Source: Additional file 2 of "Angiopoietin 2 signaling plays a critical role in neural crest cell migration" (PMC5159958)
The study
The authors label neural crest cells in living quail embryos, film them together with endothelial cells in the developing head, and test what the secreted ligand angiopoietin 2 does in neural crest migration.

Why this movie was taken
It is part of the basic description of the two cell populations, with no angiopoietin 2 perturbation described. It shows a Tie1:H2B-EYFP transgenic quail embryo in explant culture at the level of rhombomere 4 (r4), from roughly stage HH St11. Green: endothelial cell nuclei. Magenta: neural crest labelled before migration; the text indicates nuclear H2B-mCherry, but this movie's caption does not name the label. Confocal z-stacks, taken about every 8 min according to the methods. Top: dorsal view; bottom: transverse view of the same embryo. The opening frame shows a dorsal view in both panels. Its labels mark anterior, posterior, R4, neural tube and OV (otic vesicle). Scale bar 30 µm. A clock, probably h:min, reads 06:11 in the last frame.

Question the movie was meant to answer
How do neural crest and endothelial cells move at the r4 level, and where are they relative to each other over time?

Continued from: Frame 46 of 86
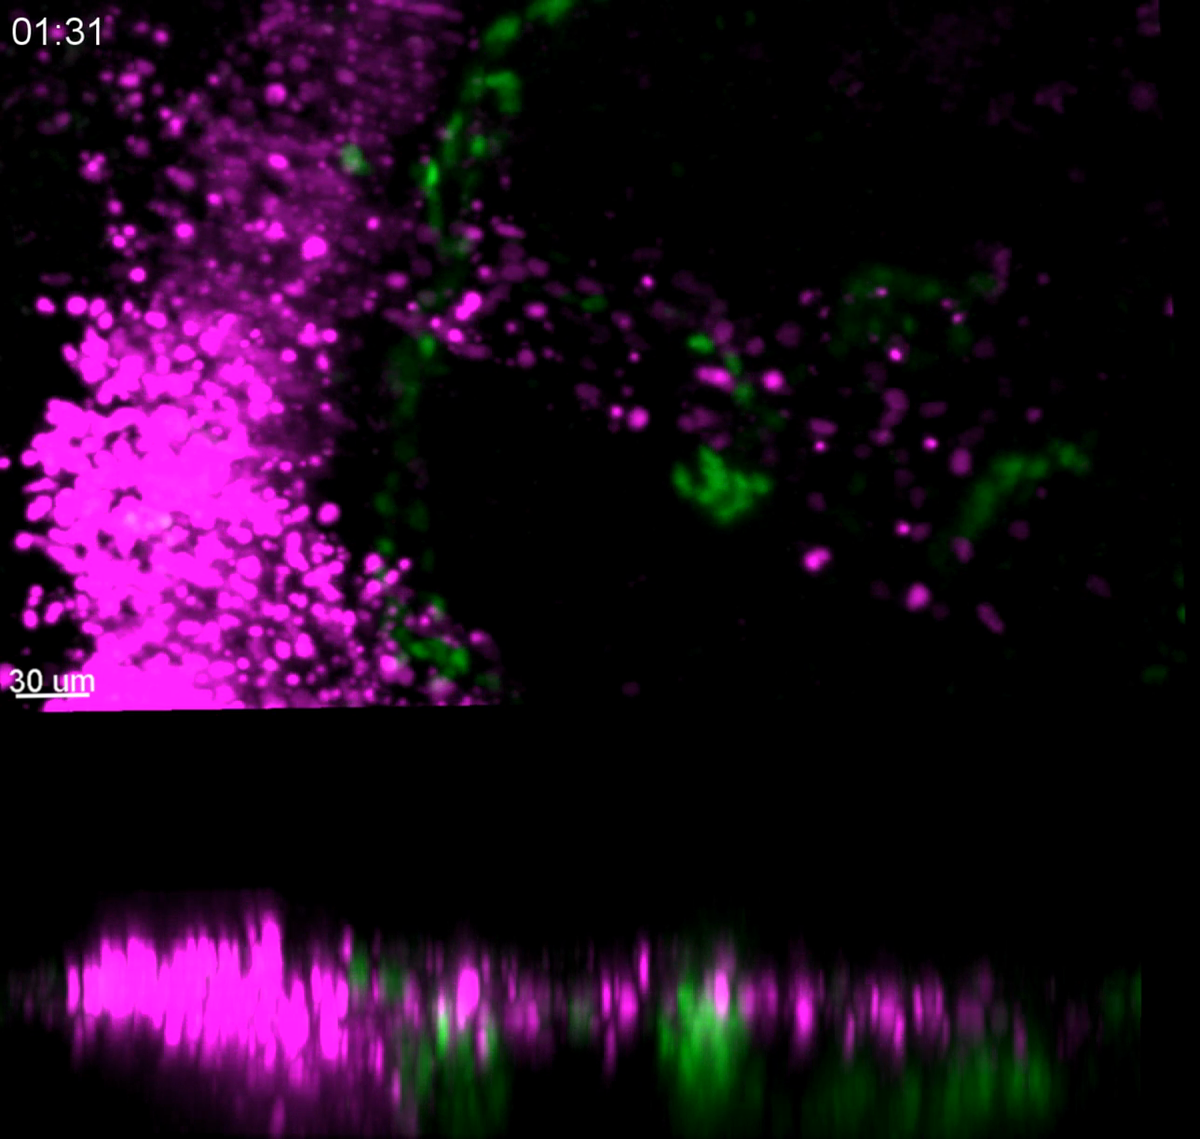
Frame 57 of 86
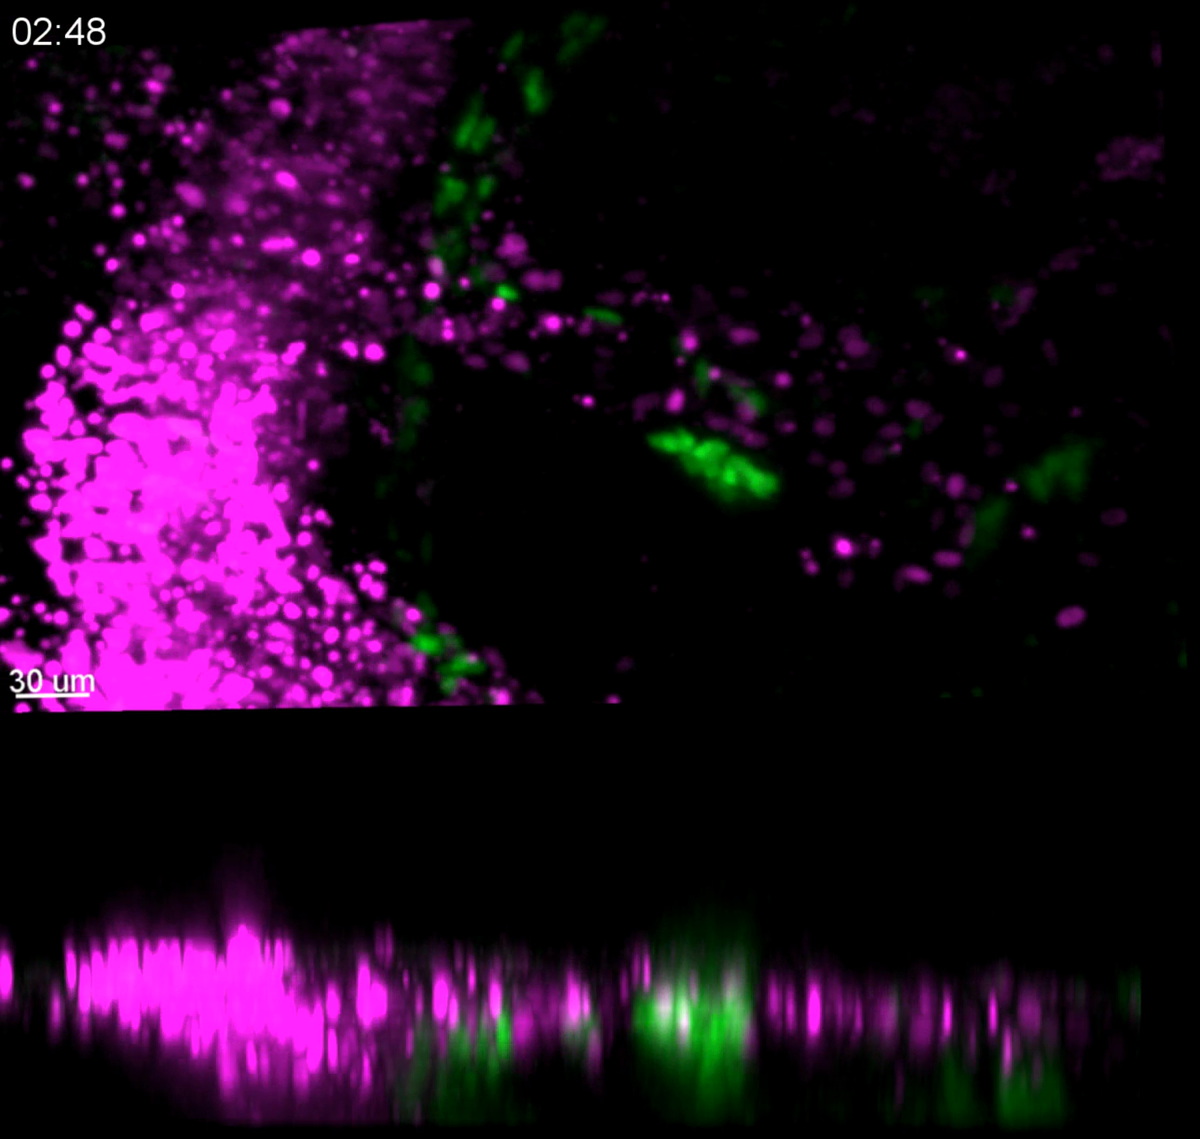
Endothelial cells are now streaming medially in single file through the crest. The faint nucleus seen earlier gains almost another 50 µm and slows about 15 µm from the perineural row. After a brief pause, the elongated nucleus at the front of the short chain follows it, covering roughly 80 µm, fastest in mid-journey, and ends some 30 µm lateral to the row at r4. A third follows along nearly the same path. In transverse view the elongated nucleus passes at crest depth, so both populations share this lane; perhaps the followers use a common cue or substrate, such as VEGF from the neural tube.

Crest cells keep moving the other way, but unevenly: one posterior-lateral cell advances about 35 µm outward, while a bright neighbour shifts only about 10 µm, and the average outward advance of the lateral crest slows late in the interval. The otic side remains sparse.

The main endothelial cluster stays put but lengthens into an oblique bar, probably cells rearranging into a vessel cord. Farther lateral endothelial signal shrinks, through cell departure or loss of signal at depth.

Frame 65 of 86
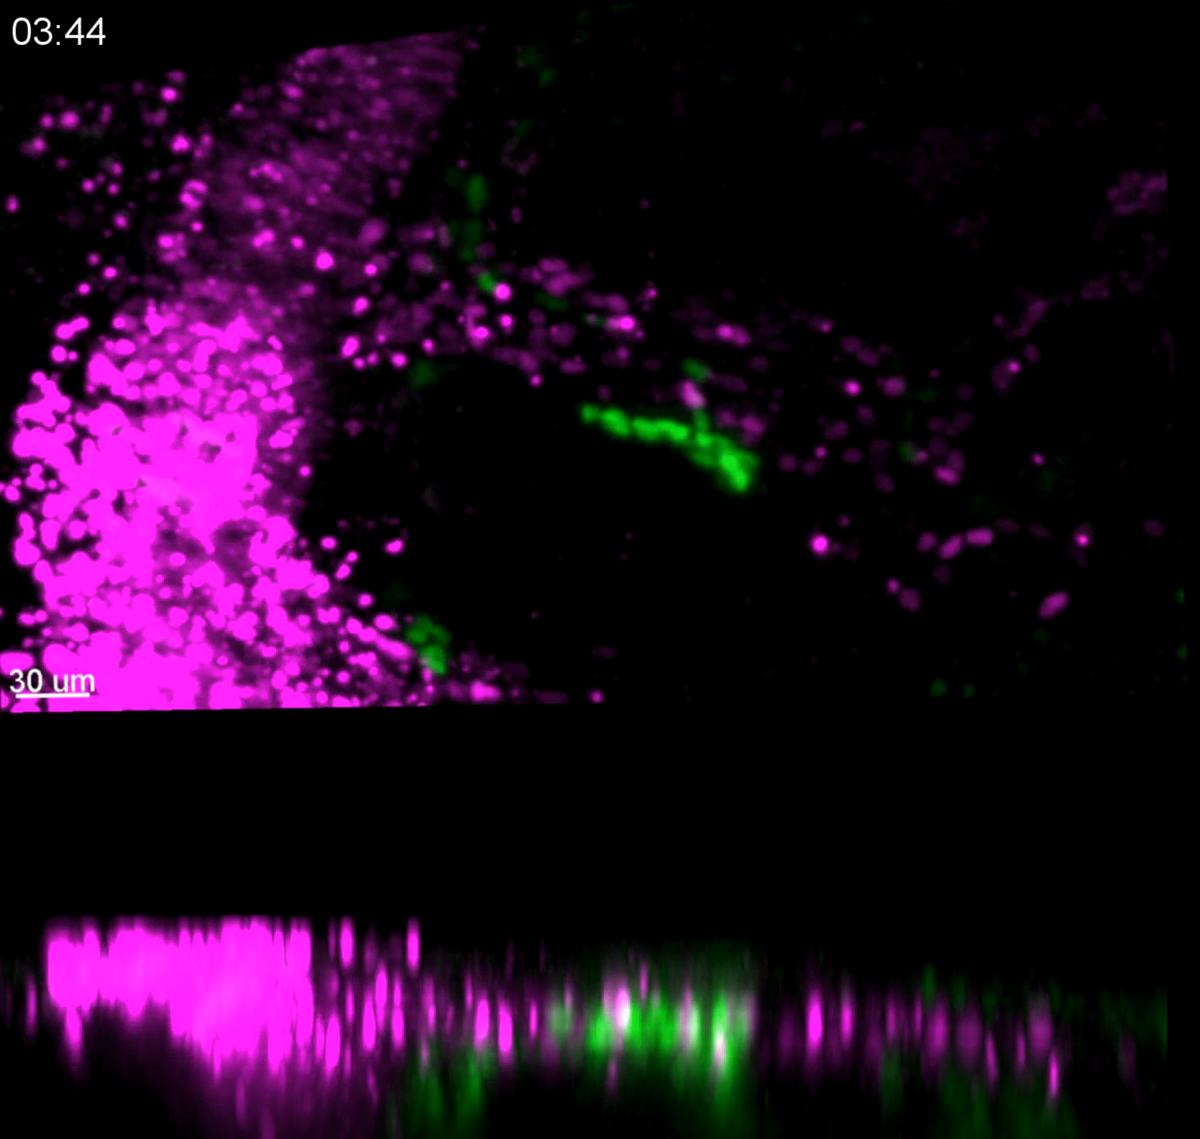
The first endothelial file now joins the perineural row. Its elongated nucleus turns slightly anteriorly and merges with the row's signal by about 03:16, the next comes up close behind after a further 50 µm or so, and more nuclei enter the same lane through the crest. Nuclear labelling cannot show whether they connect.

The main endothelial group follows as a connected cord. It barely changes at first, then its medial end advances steadily, about 27 µm in 56 min, while its lateral end shifts only about 8 µm. The leading part thins to roughly one nucleus wide, so cells are probably rearranging into a file or following a leader, like a vessel sprout. It remains some 60 µm short of the row. Unlike the first file, it skirts the posterior edge of the crest stream, although it overlaps crest depths in transverse view.

Near the neural tube the stream fills with more crest nuclei, probably later emigrants. Farther out, the crest makes almost no net outward progress. The far-lateral endothelial signal fades dorsally but reappears faintly at deep levels when the imaged depth abruptly extends ventrally, favouring lost detection over departure for at least some cells. Dimming of the perineural row is therefore also not evidence that it dispersed.

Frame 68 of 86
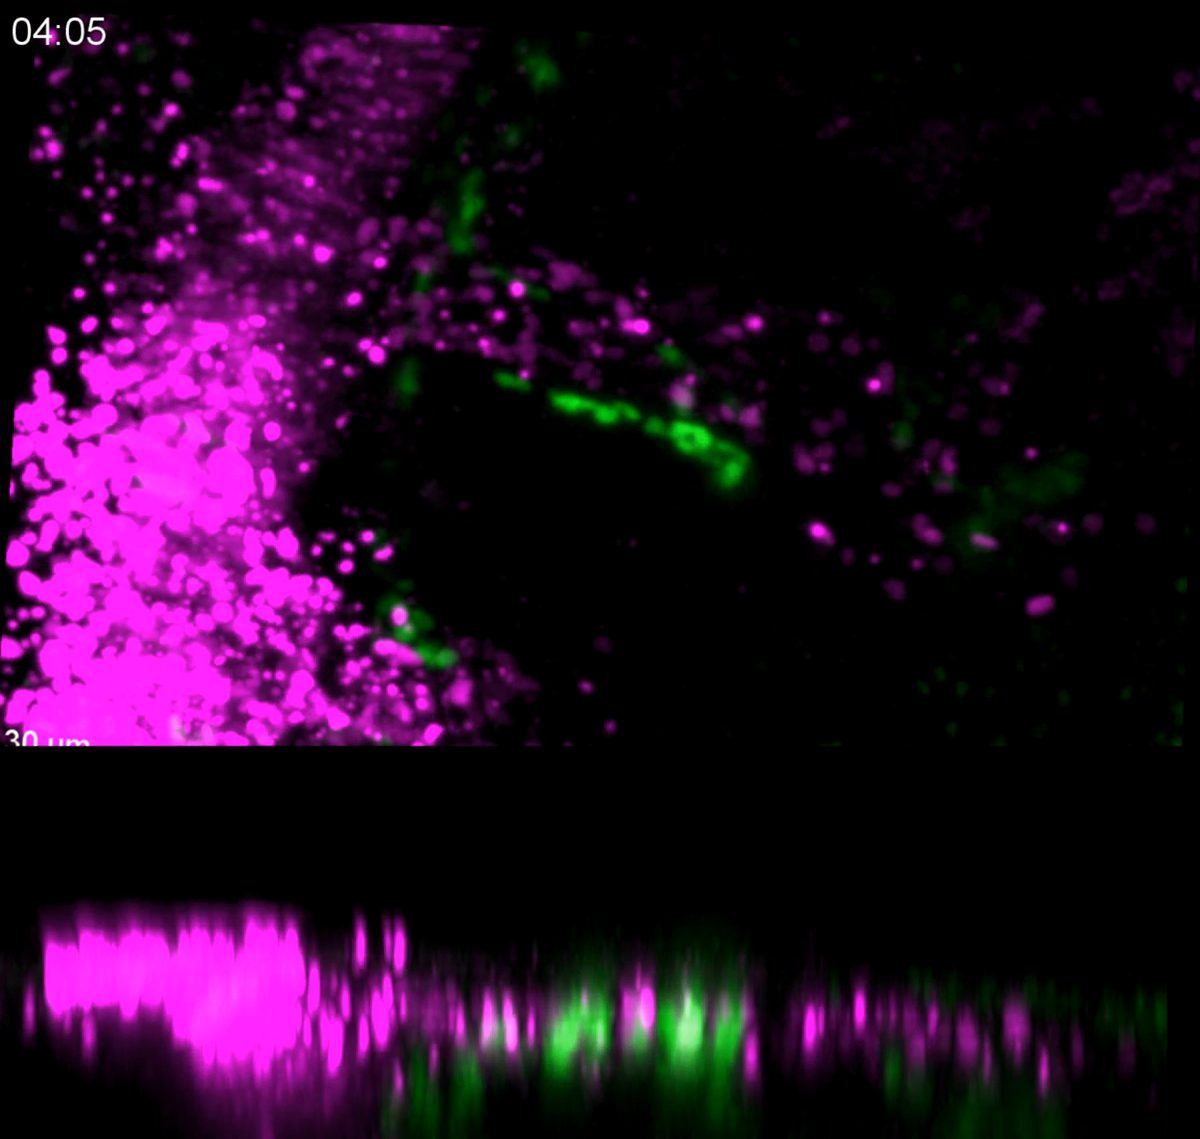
The endothelial cord is now extending quickly toward the neural tube, led by one nucleus that has pulled ahead. Its leading tip advances about 35 µm in 21 min, with the largest step first, compared with 27 µm over the previous 56 min. The rear shifts only a few micrometres, so the file stretches and gaps open between its nuclei. This fits a leader cell drawing out a sprout-like strand, although nuclear labelling cannot show whether the cells remain joined. The tip is now roughly 35 µm from the perineural row, and in transverse view it overlaps crest nuclei in depth. Farther anterior, inside the crest stream, the last nuclei of the first file draw up behind the row as a thin strand.

Several crest cells in the stream move the opposite way, by about 5–10 µm, while some farther lateral cells stall or drift medially. The countercurrent therefore persists, with the endothelial leader currently faster.

Far-lateral endothelial signal reappears abruptly in the dorsal view and the perineural row brightens. Both follow from the same extension of the imaged depth already seen in the transverse view, which appears to run about one time point ahead of the dorsal one, and they confirm that the earlier dimming was largely lost detection.

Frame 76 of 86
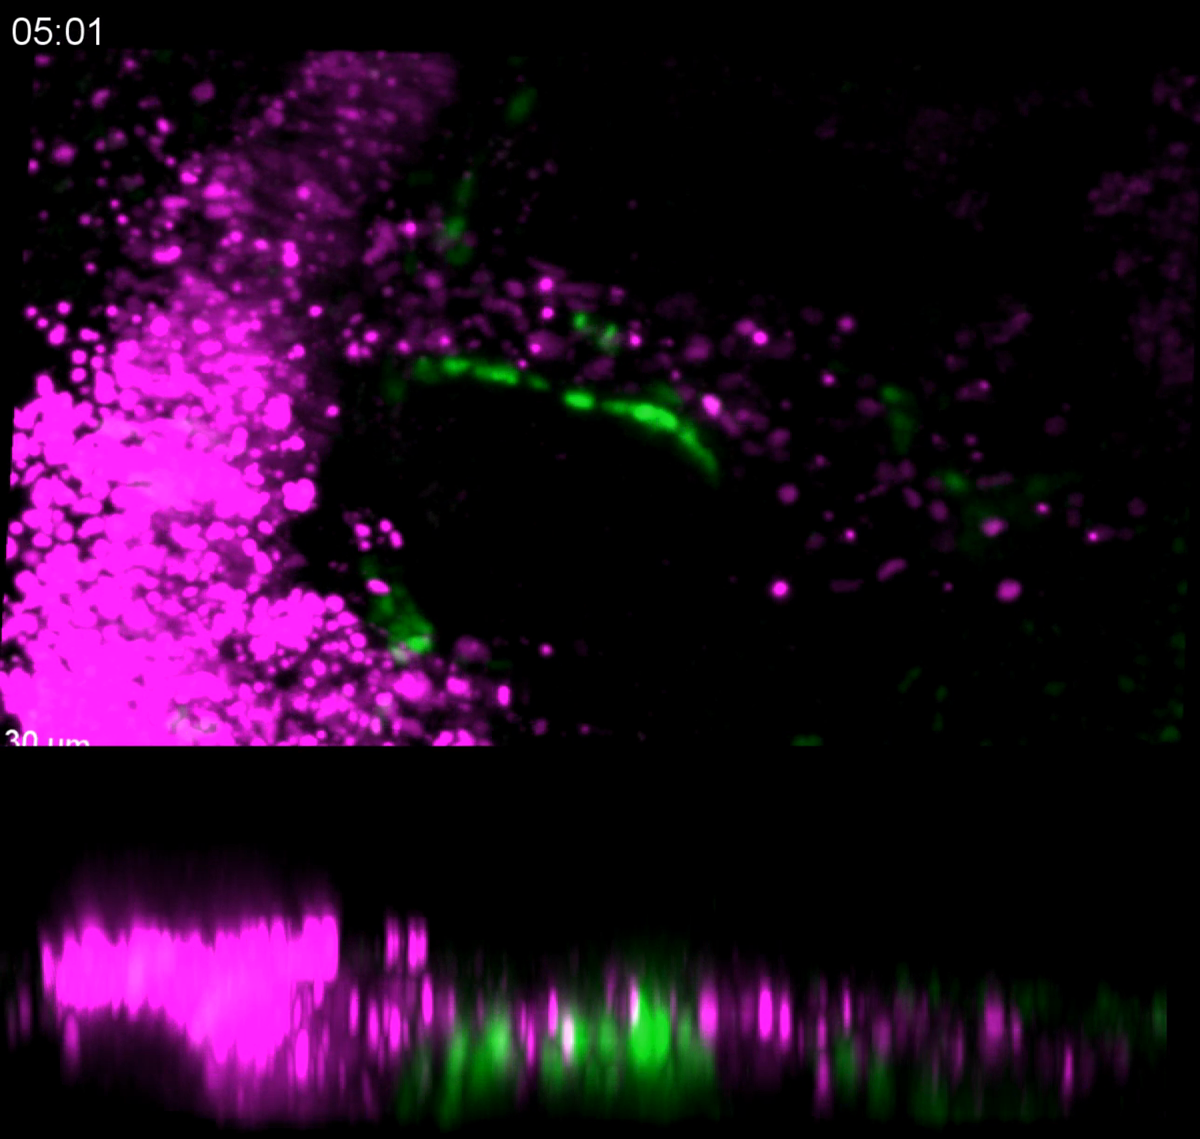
The endothelial cord has now bridged most of the mesenchyme and reached the perineural row. Its tip advances about 33 µm in 56 min, slower than the preceding burst, and ends beside the row's faint signal while the rear shifts only about 9 µm. The cells now form a long, mostly one-nucleus-wide file, as expected if a sprout were joining the perineural plexus, but nuclei alone cannot show a junction or lumen. In transverse view the medial part lies mainly at middle to ventral levels, matching the row.

A second, small endothelial group moves medially about 30 µm within the crest stream itself, so endothelial cells travel through the crest as well as along its posterior border.

Beside the cord, what is probably one crest cell steps about 13 µm outward, then pauses. Farther lateral crest cells shift medially, one also strongly posteriorly; a distant crest patch shifts medially too, so tissue drift probably contributes to their apparent reversal and slightly inflates endothelial progress.

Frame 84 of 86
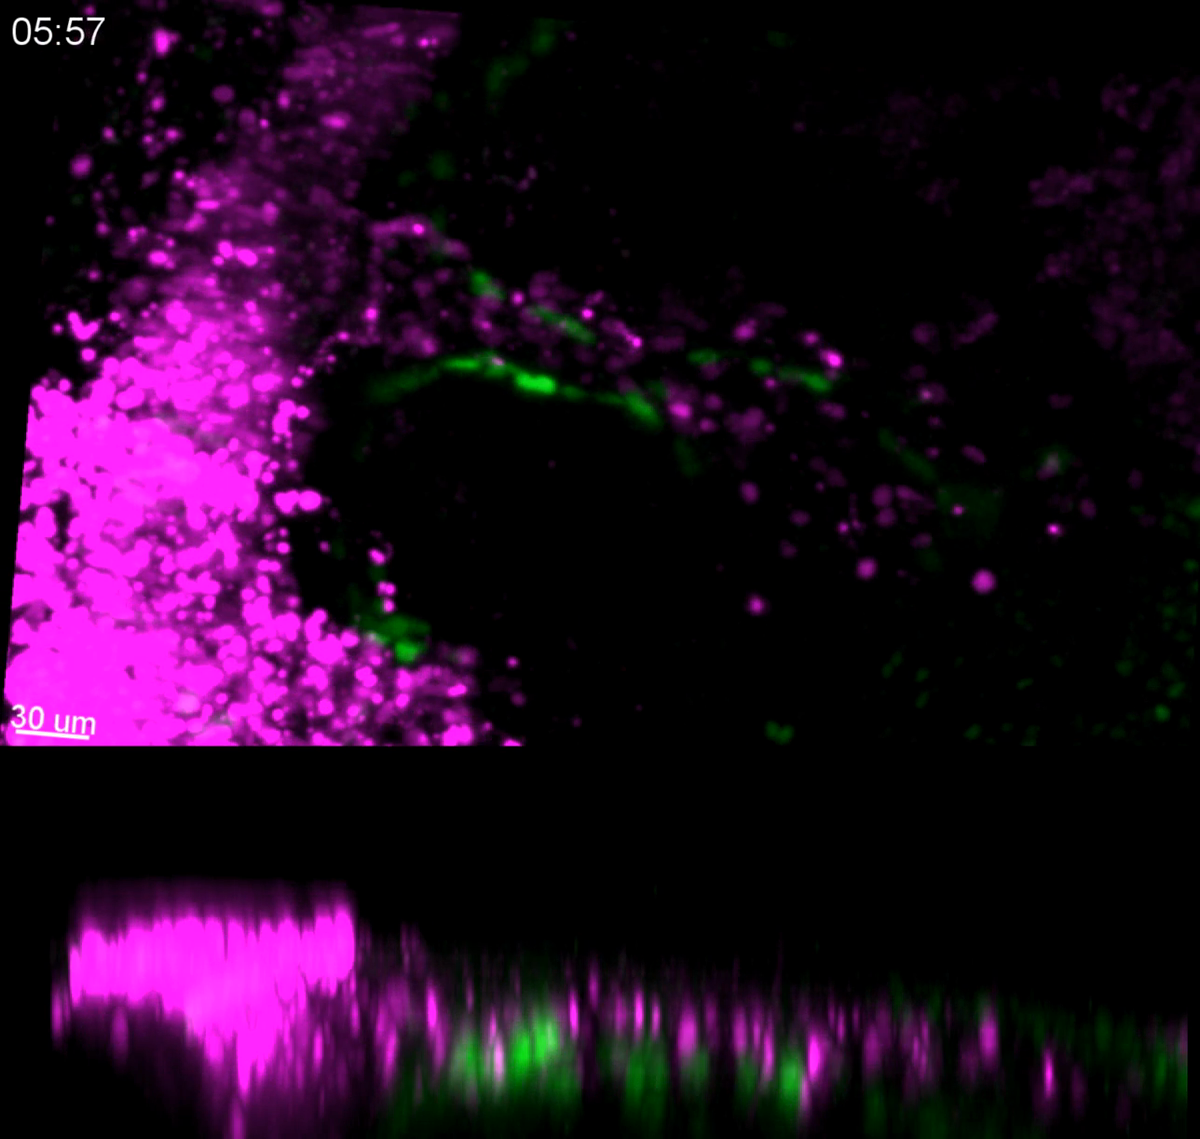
More endothelial cells are entering the crest stream. A second file, starting far laterally, advances roughly 75 µm medially in 56 min and stretches into a strand of separate nuclei. The small group already in the stream also strings out: its leader moves nearly 40 µm, mostly early, while the cells behind move less. Leader-and-follower migration therefore recurs along the lane the earliest endothelial cells used, perhaps toward a cue from the neural tube such as VEGF.

The first cord, having arrived, gains little at its tip. Its faint medial end becomes clearer and its rear gradually catches up by about 12–20 µm, so the file is probably consolidating beside the perineural row.

One bright crest cell probably moves about 30 µm outward, ending beside the second file in projection, so opposing traffic shares this lane. Two far-lateral crest cells shift medially together by about 10 µm, and the distant patch by more. About 4 µm of this is one late shift of the whole field, neural tube included; the remainder grows with distance from the tube, which points to lateral tissue retraction that slightly inflates endothelial speeds. Loss of the dorsalmost crest nuclei in transverse view accompanies an abrupt shift in imaged depth, so it is not ventral migration.

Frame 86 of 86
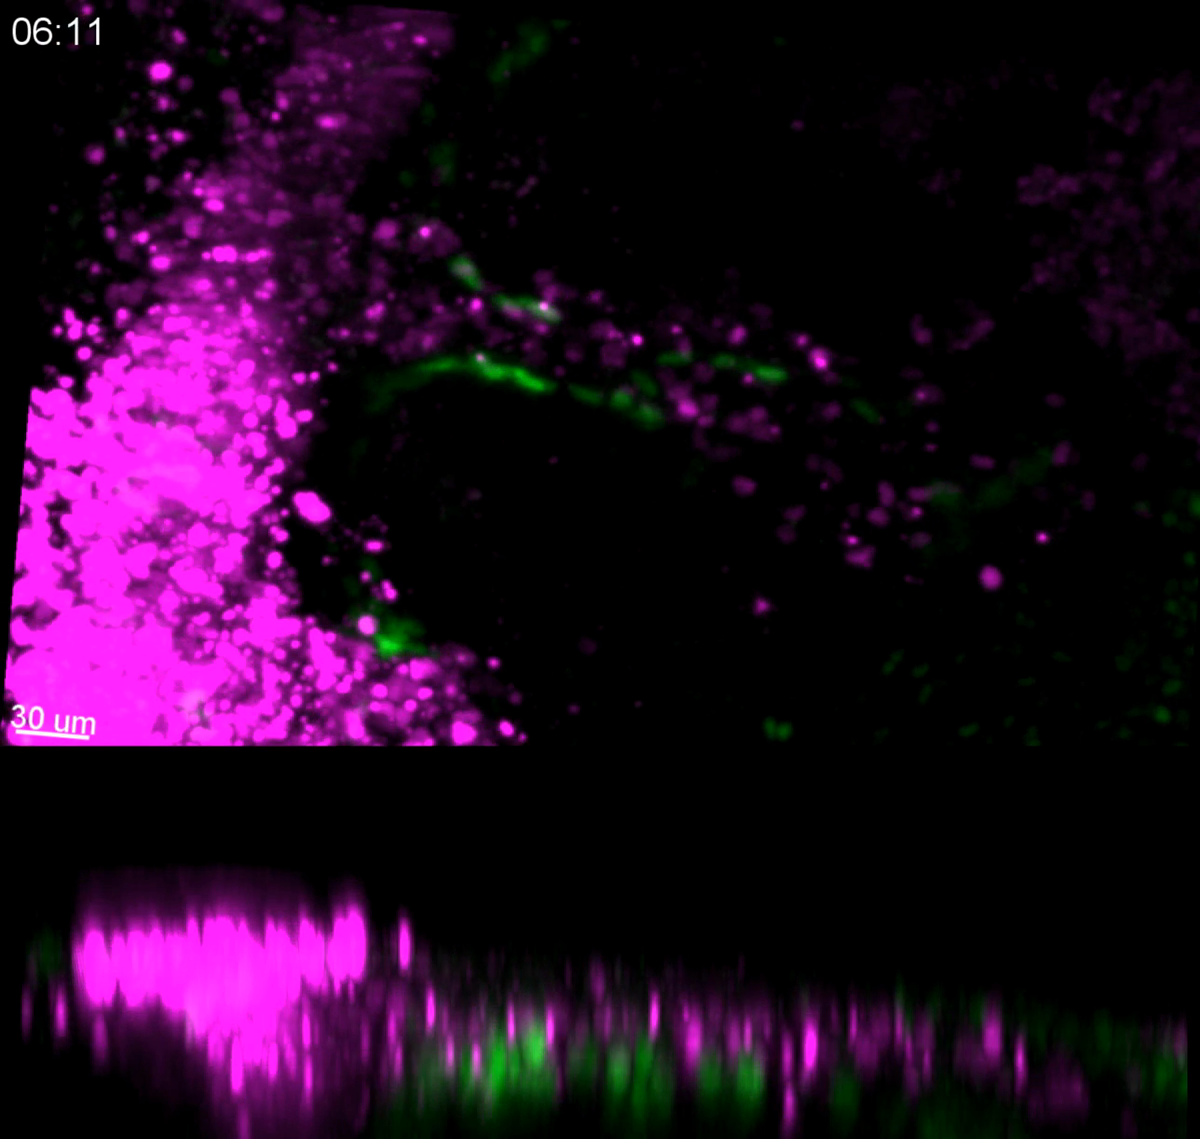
The two endothelial groups inside the crest stream are still migrating medially, while the first cord has settled. In 14 min the second file's leading nuclei advance about 12–19 µm and a trailing one about 25 µm, so followers are keeping up. The small group ahead moves about 9 µm at its leader and 15 µm behind, closing its gap. The first cord barely shifts beside the perineural row, as expected if it has arrived and stopped.

Traceable crest cells meanwhile move about 5 µm or less, some medially with the distant patch. That bounds the drift and confirms active endothelial migration; outward crest traffic is not evident in this short interval.

In transverse view endothelial cells remain mainly ventral to the crest, with overlap. Over the movie, crest occupied this corridor before these strands crossed it, so later endothelial cells travel through and along an established stream, perhaps toward neural-tube VEGF; this movie cannot identify the cue.

